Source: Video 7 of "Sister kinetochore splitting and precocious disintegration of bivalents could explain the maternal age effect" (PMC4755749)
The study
The authors examine chromosome organization, and how chromosomes interact with the spindle, in live and fixed human oocytes donated by women aged 23 to 46 receiving assisted reproduction treatment. The oocytes were immature at the time of the ICSI procedure.

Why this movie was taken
It belongs to the live-imaging part of the study, which follows meiosis I in oocytes whose chromosomes differ in how well they are aligned on the spindle. One live oocyte, microinjected with mRNA for fluorescent proteins, is filmed by confocal microscopy at 37°C. Green: microtubules (EGFP-MAP4). Magenta: chromosomes (H2B-mRFP1). Single panel showing part of the oocyte. A white arrow, where present, marks a chromosome of interest. The printed clock (hours:minutes) runs from 00:00 to 06:35 over 80 frames, so about 5 min apart; what time zero corresponds to is not stated. The methods give 4 µm confocal sections; whether frames are projections is not stated for this movie. Scale bar 5 µm. Donor age is not given.

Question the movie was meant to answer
Where are the chromosomes relative to the spindle over time, and what do the chromosomes and spindle do during the recording?

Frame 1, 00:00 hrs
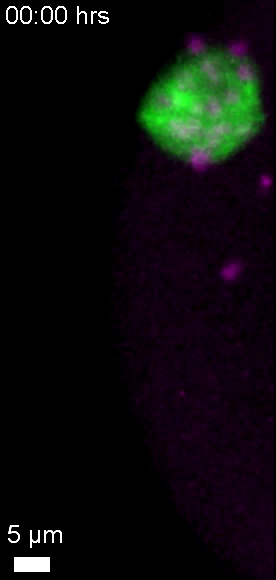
This human oocyte is in meiosis I, when paired homologous chromosomes (bivalents) should be held at the spindle equator, then separated so that half go into a small polar body. Human oocytes lack centrosomes; from other work, their microtubules assemble over many hours around the chromosomes, aided by Ran-GTP, and are sorted into two poles while kinetochores gain attachments. The spindle checkpoint should delay anaphase until then, but in mammalian oocytes it tolerates some misaligned chromosomes. The movie tests what the spindle and chromosomes do when alignment is poor.

At time zero the oocyte has built a dense, broad spindle about 17 µm across, close to the cell edge. EGFP-MAP4 shows two blunt points on opposite sides, probably the poles, so it looks roughly bipolar. The chromosomes have not congressed: H2B-mRFP1 marks bodies scattered through the spindle with no metaphase plate, and at least three sit at its margin. Two more lie in the cytoplasm, one about 15 µm from the spindle, with no detectable microtubules around them. They are probably whole chromosomes or bivalents that were never captured or were lost, though chromatin fragments are possible. With no segregation visible, this fits prometaphase I, though the preceding history is unknown.

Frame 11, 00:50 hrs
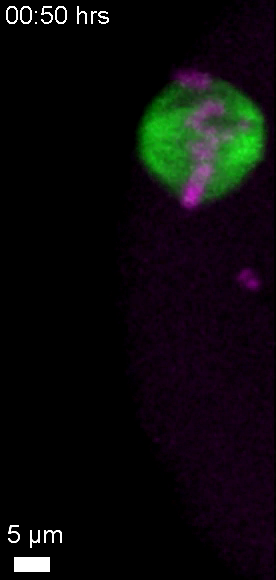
The oocyte is now congressing its chromosomes. By about 25 min several bodies lie in a row midway between the two poles, and by 40–50 min H2B-mRFP1 marks a nearly continuous band across the spindle. This is probably kinetochores gaining attachments to both poles, helped by motors that push chromosomes toward the equator. Spindle rotation could sharpen the band, but the poles stay on opposite sides, favouring real alignment.

The plate is still imperfect: it is compact at one end and bent at the other, with a faint body toward one pole and others still at the spindle margin. The spindle has rounded and its poles are blunter, with no sign of anaphase.

The larger cytoplasmic body opens into a ring about 3 µm across, then looks two-lobed. That favours an intact bivalent, held by chiasmata, over a fragment. It still lacks detectable microtubules and remains uncaptured; its gap to the spindle narrows mainly because the spindle shifts. The smaller body fades from view, with no capture seen.

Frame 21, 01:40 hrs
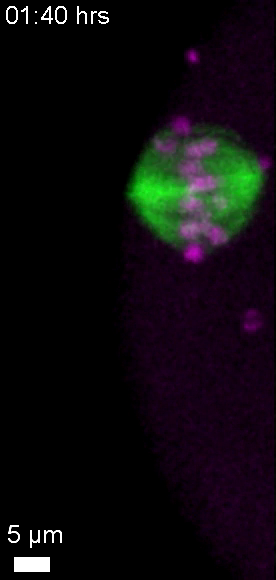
The oocyte brings chromosomes to the equator but does not hold them there. The band breaks into separate bodies and staggers at 01:05 and 01:25, then is a column again by 01:40, so the earlier alignment was provisional. Bivalents probably keep losing and remaking kinetochore attachments, though spindle turning could contribute. Two bodies stay at the spindle margin at opposite ends of the equator.

One chromosome fails to align: probably the body already off the plate at 00:50, it reaches one pole by about 01:15, and by 01:30–01:40 it lies just outside. EGFP-MAP4 converges sharply on the opposite pole by 01:40, consistent with better pole focusing. There is no anaphase.

A small body enters view at 01:00, shifts about 6 µm relative to the spindle in 5 min, then stays roughly 10 µm away. It may be the one that faded earlier. With no visible microtubules, actin or cytoplasmic flow probably carried it. The ring-shaped body remains uncaptured: it wanders about 6 µm sideways between 00:50 and 01:15 and back by 01:40, while the spindle drifts smoothly. Whole-oocyte drift alone cannot explain that, so the cytoplasm around it is probably moving too.

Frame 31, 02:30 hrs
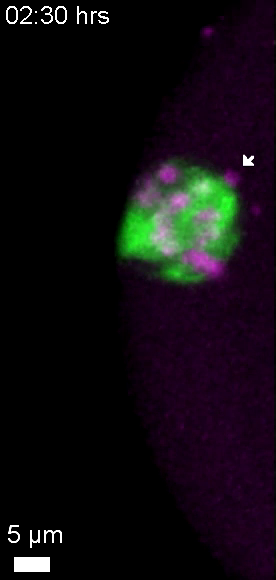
The oocyte is still held before anaphase, and its chromosome column opens into a ring. The column loosens and staggers at 01:50–01:55, and by 02:20–02:30 H2B-mRFP1 marks bodies arranged around a hollow centre, roughly 8–10 µm across. About 15–20 bodies can be distinguished, much as before, so bivalents do not appear to have split into homologues; the seeming two groups are opposite sides of the ring. Over the same time the spindle's visible length falls from about 19 to 17 µm. Spindle tilt would explain both, showing an equatorial belt of chromosomes obliquely rather than edge-on, although renewed loss of alignment could contribute.

Alignment remains incomplete. The arrowed chromosome stays just outside one pole throughout. The body at one equatorial margin elongates to about 6 µm, probably as two neighbours lie end to end; the body at the opposite margin moves closer to the ring.

The pole at the cell edge broadens, and a microtubule bundle splays from the spindle's side, so the spindle's form is still changing. The ring-shaped cytoplasmic body leaves view by 02:15, uncaptured when last seen, and a small body appears near the inner pole, its identity uncertain.

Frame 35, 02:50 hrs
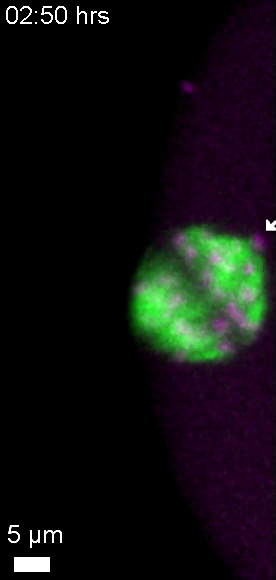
The oocyte enters anaphase I: around 02:40 its bivalents appear to come apart into homologues. H2B-mRFP1 bodies become smaller, dimmer and more numerous, from fewer than 20 distinguishable at 02:35 to about 30 by 02:45–02:50. Separase has probably cleaved arm cohesin, although no reporter shows this. By 02:50 the bodies are gathering into an outer and an inner set, about 8 µm apart, with several still along the zone between them.

The spindle enlarges from about 18 by 16 to 20 by 18 µm, and from 02:45 EGFP-MAP4 weakens along an oblique zone across it, a clear cleft by 02:50. Another oocyte in this study shows the same pale zone as its chromosomes separate, so it is probably the midzone, where overlapping microtubules bind little MAP4, rather than the spindle breaking in two. A slight bulge at the cell edge would fit early polar body formation, but no furrow is visible.

The elongated marginal body resolves into at least three, favouring clustered neighbours, although a bivalent coming apart is possible. The arrowed chromosome remains one body just outside the inner half, still not incorporated and not visibly split.

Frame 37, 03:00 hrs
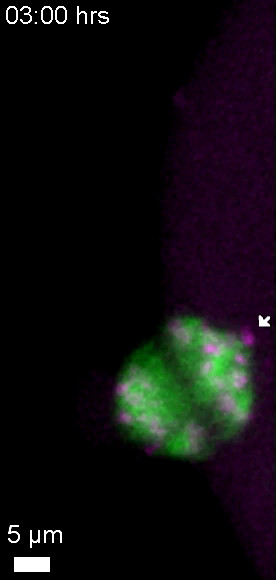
The oocyte is now carrying out anaphase I and has begun extruding its first polar body. H2B-mRFP1 marks chromosomes lying mostly in two groups about 12 µm apart, one on the outer side of the outer half and one in the inner half. The cleft has largely emptied, though a few bodies remain near its ends. This steady separation confirms that homologues are parting along the spindle, and argues against the spindle simply falling apart.

By 03:00 the outer half protrudes beyond the oocyte's contour, with a faint rim of cytoplasm outside it and notches beside the cleft. An actomyosin ring is probably starting to constrict around the midzone, where microtubule signal is weakest. The spindle also moves about 13 µm, mostly after 02:55, while the oocyte's outline changes; cortical contraction or rolling could cause this.

The arrowed chromosome stays beside the inner half, so the oocyte will probably retain it unsegregated. Alignment failure has not blocked anaphase, consistent with a permissive checkpoint, although a misaligned chromosome may still have had attached kinetochores.

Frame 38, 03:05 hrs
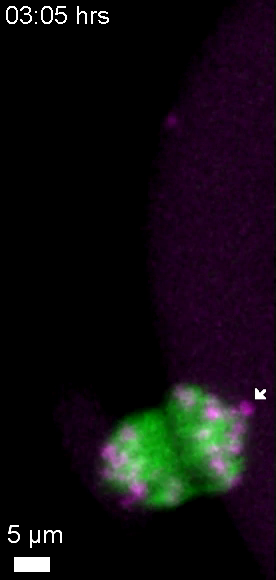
The oocyte continues to extrude its first polar body, with cytokinesis probably starting before the chromosomes have separated cleanly. The outer spindle half now sits largely beyond the oocyte's contour, and the faint cytoplasm outside it has grown into a cap several µm deep. The notch at one end of the cleft deepens, while the microtubule waist narrows by only about 1 µm. A contractile ring beginning to squeeze the midzone would explain this, although some spindle tilt is possible.

H2B-mRFP1 shows the outer group gathering toward the far side of the polar body, while the inner chromosomes remain spread out. At least one body on each side still lies near the cleft, probably late segregators. The arrowed chromosome travels with the inner half, still beside it and on the oocyte side.

The spindle shifts about 8 µm, but a small H2B body at the distant cortex moves only about 3 µm. Simple drift cannot explain both; rolling or cortical deformation could. That body, about 45 µm from the spindle, may be one of the uncaptured chromosomes, but its identity is unproven.

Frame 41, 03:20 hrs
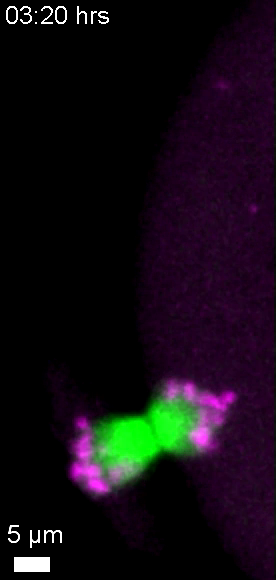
The oocyte is completing anaphase I while cytokinesis pinches off the first polar body. H2B-mRFP1 marks chromosomes gathering into two arc-shaped groups at the spindle's outer ends, their centres now about 17 µm apart. The bodies near the cleft mostly join these groups; one dim body still lags in the polar body half, and no chromosome visibly bridges the waist.

The waist narrows steadily from roughly 11 to 6 µm, consistent with a contractile ring compressing the midzone. EGFP-MAP4 brightens on both sides, probably because microtubules are bundling into a central spindle. The thin dark line persists between the closely joined halves, as expected if it marks a packed overlap that MAP4 labels poorly.

The inner group moves poleward to meet the arrowed chromosome, which remains on the oocyte side without visibly segregating. Two small H2B bodies also remain in the oocyte, far from the spindle and without detectable microtubules.

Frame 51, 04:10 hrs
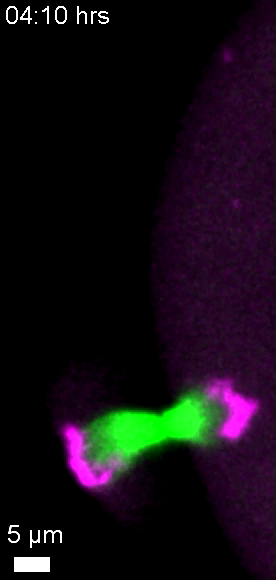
The oocyte has moved from anaphase I into telophase I, with the spindle elongating and the polar body still joined by a narrow stalk of microtubules. The chromosome groups move from about 17 to 22 µm apart, mostly by 03:45 and more slowly afterwards. This is probably anaphase B, with sliding midzone microtubules pushing the sets apart. The waist narrows to about 4 µm, consistent with continued ring constriction, but abscission is not visible.

H2B-mRFP1 shows separate bodies merging into two dense masses, as telophase chromosomes cluster. The lagging body in the polar body closes on the trailing end of the outer mass and is no longer cleanly separate from it. The formerly arrowed chromosome can no longer be distinguished from the inner mass, so it has probably been retained in the oocyte, risking aneuploidy. Two small H2B bodies remain isolated there too.

EGFP-MAP4 concentrates in the central spindle and thins next to the chromatin, suggesting kinetochore-side microtubules are disassembling. The signal is saturated across the waist, so whether the dark midzone line persists cannot be judged.

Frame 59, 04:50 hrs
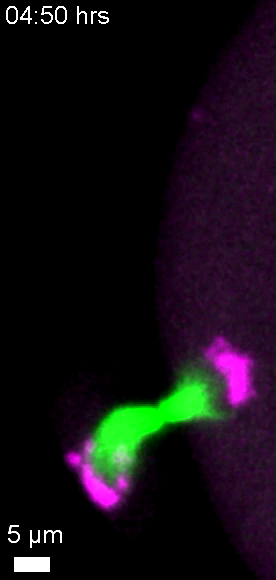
The oocyte stays in telophase I: the spindle elongates more slowly and now bends, with its two chromosome sets moving only from about 22 to 24 µm apart in 40 min. The stalk thins from roughly 4 to 3 µm, so the ring is probably still closing slowly around the midzone bundle, without abscission. The polar body half curves progressively, perhaps because the polar body is pivoting on its stalk or is confined by the zona pellucida.

The lagging polar-body chromosome has not been incorporated: H2B-mRFP1 shows a dim body embedded in microtubules, several µm behind the outer mass. In the oocyte, one body separates slightly from the inner mass around 04:25–04:35, then touches it again; its identity is uncertain. The chromosomes remain condensed, as expected without a nucleus between meiosis I and II.

Faint microtubules splay toward the inner chromosomes, perhaps midzone remnants rather than a new spindle. One cortical H2B body moves about 13 µm nearer the inner set, apparently without microtubules, favouring cortical or cytoplasmic flow. A much smaller H2B dot also appears near the inner set at 04:15 and wanders several µm between frames, more like a drifting particle than a chromosome.

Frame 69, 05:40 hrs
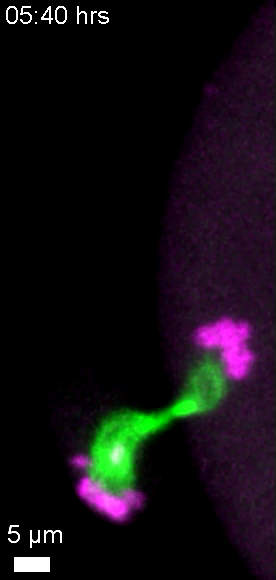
The oocyte is dismantling its telophase spindle while the midzone is squeezed towards a midbody. EGFP-MAP4 stays strongest in short bundles flanking the stalk, whose waist thins from about 3 to just under 2 µm. A closing contractile ring compacting overlapped microtubules would explain this; abscission is still not visible.

From about 05:15 the oocyte-side microtubules dim quickly, and by 05:40 they form a pale, hollow-looking oval between stalk and chromosomes. Depolymerization has probably spared the stable overlap. The oval contains no visible chromosomes, so it is more likely a spindle remnant than a meiosis II spindle, though early reorganization is possible.

The chromosome sets reach about 27 µm apart, partly through renewed movement of the inner set, which becomes lumpier without decondensing into a nucleus. In the polar body, the lagging chromosome remains about 6 µm from the centre of the outer mass, still embedded in the denser remaining microtubules. A second body at the flank of that mass detaches from about 05:10 and lies about 2 µm from it at 05:40. The polar body's set is therefore still not gathered as cytokinesis nears completion.

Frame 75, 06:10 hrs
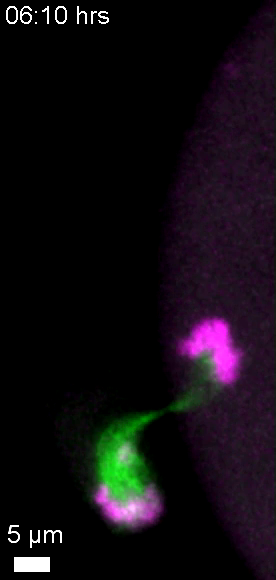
The oocyte is nearly finished clearing its half of the meiosis I spindle and has squeezed the polar body connection to a thread. The waist thins from just under 2 µm to about 1 µm or less, near the resolution limit. EGFP-MAP4 still crosses it continuously, so abscission remains unproven. The short bundles flanking the waist now fade too, so the overlap I called spared at 05:40 was only slower to disassemble.

Oocyte-side microtubules fade to a wisp in the hollow of the inner chromosome mass, which stays bright and condensed. This argues against simple focus loss and supports the spindle-remnant reading; no meiosis II spindle has formed yet. The polar body keeps many more microtubules, perhaps because its cytoplasm is now largely isolated.

In the polar body, the outer mass curves around the microtubule end. The flank body rejoins that mass by 05:45, while the lagging chromosome stays about 7 µm from its centre. The two sets return to about 25 µm apart, probably through polar body pivoting and inner-set drift, so spindle elongation has ended.

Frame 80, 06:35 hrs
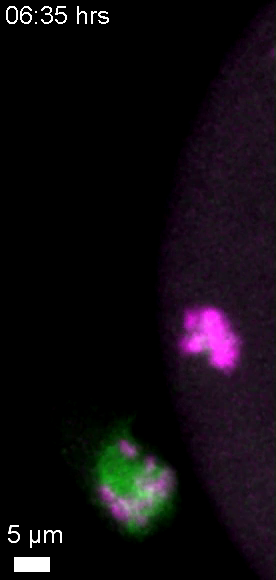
The oocyte breaks the last microtubule link to its polar body. EGFP-MAP4 is interrupted at the waist by 06:15, and the gap widens as both ends recede. Severing or depolymerization of midbody microtubules would explain this; it fits abscission, but without a membrane marker that remains unproven.

The oocyte's spindle remnant vanishes by 06:30. Its chromosomes stay in one condensed, lobed mass near the cortex, as expected between the divisions. No new microtubules are detectable around the mass, so a meiosis II spindle has not formed. The small H2B body long held at the distant cortex probably moves about 5 µm inward by 06:30, again without visible microtubules, so it stays apart from the main set.

The polar body keeps many microtubules, though dimmer, and they round up into a disordered mass about 11 µm across. Its chromosome arc breaks into scattered bodies, probably because nothing now holds the set together. The lagging chromosome ends near the stalk side, still apart from most others.

Overall, this oocyte divided despite misaligned chromosomes and isolated H2B bodies outside the spindle, so aneuploidy is likely, though chromosomes were not counted.

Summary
Human oocytes lack centrosomes; from other work, they build the spindle around their chromosomes (PMC13609810), and the mammalian oocyte checkpoint responds weakly to a few misaligned chromosomes (PMC3898714). At 00:00 this oocyte has a broad, roughly bipolar spindle with H2B-marked bodies scattered through it, at its margin and in the cytoplasm. Many congress into a band by 00:40–00:50, but the band repeatedly staggers and the arrowed chromosome moves outside one pole. Around 02:05–02:35 the chromosomes appear as a ring, probably an equatorial belt seen obliquely. Around 02:40 the bodies become smaller and more numerous, marking anaphase I onset; a pale midzone appears from 02:45, and by 03:00 two chromosome sets separate while the outer half protrudes as the first polar body. The waist narrows from about 11 to 6 µm by 03:20, probably through a contractile ring. The sets reach about 22 µm apart by 04:10 and about 27 µm by 05:40. From 05:15 oocyte-side microtubules disassemble; the microtubule link breaks around 06:15. At 06:35 the oocyte holds one condensed chromosome mass, without a meiosis II spindle.

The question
The movie answers partly. Chromosomes lie within the spindle, at its margin and beyond it (00:00); most approach the equator (00:50), but alignment is unstable, and one remains outside a pole (arrow, 02:30). The oocyte nevertheless enters anaphase (about 02:40) and extrudes a polar body (03:00–03:20), so visible misalignment did not block division here. The arrowed chromosome stays on the oocyte side (03:05) and becomes indistinguishable from the inner mass by 04:10, so it was probably retained without segregating. Another body lags in the polar body (04:50 onward). Kinetochore attachment, and so whether the checkpoint failed or was satisfied, remains unresolved, as do chromosome number and aneuploidy; spindle tilt and limited depth contribute.

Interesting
1. Isolated cytoplasmic H2B bodies show no detectable microtubules and wander several µm. If they are chromosomes, single ones may generate too little Ran-GTP signal to nucleate microtubules. Confidence is moderate for the absence and low for the cause, since fragments or H2B aggregates are possible. DNA and centromere labelling, with Ran-GTP sensors, would test this.

2. Microtubules disappear on the oocyte side by 06:30 but persist, dimmer, in the polar body, where the chromosome arc scatters. Isolated polar-body cytoplasm may regulate microtubules differently, or its spindle may be reorganizing. The asymmetry is clear; the cause is a guess. Cyclin B/CDK1 reporters and membrane labelling would relate it to abscission.

3. Before anaphase the chromosome column opens into a hollow ring (02:05–02:35) without an increase in distinguishable bodies. This could be an equatorial belt turned by spindle tilt, or renewed loss of alignment. Confidence in no homologue separation is moderate; the cause is uncertain. Fast three-dimensional imaging with kinetochore labels and a securin or separase reporter would distinguish them.

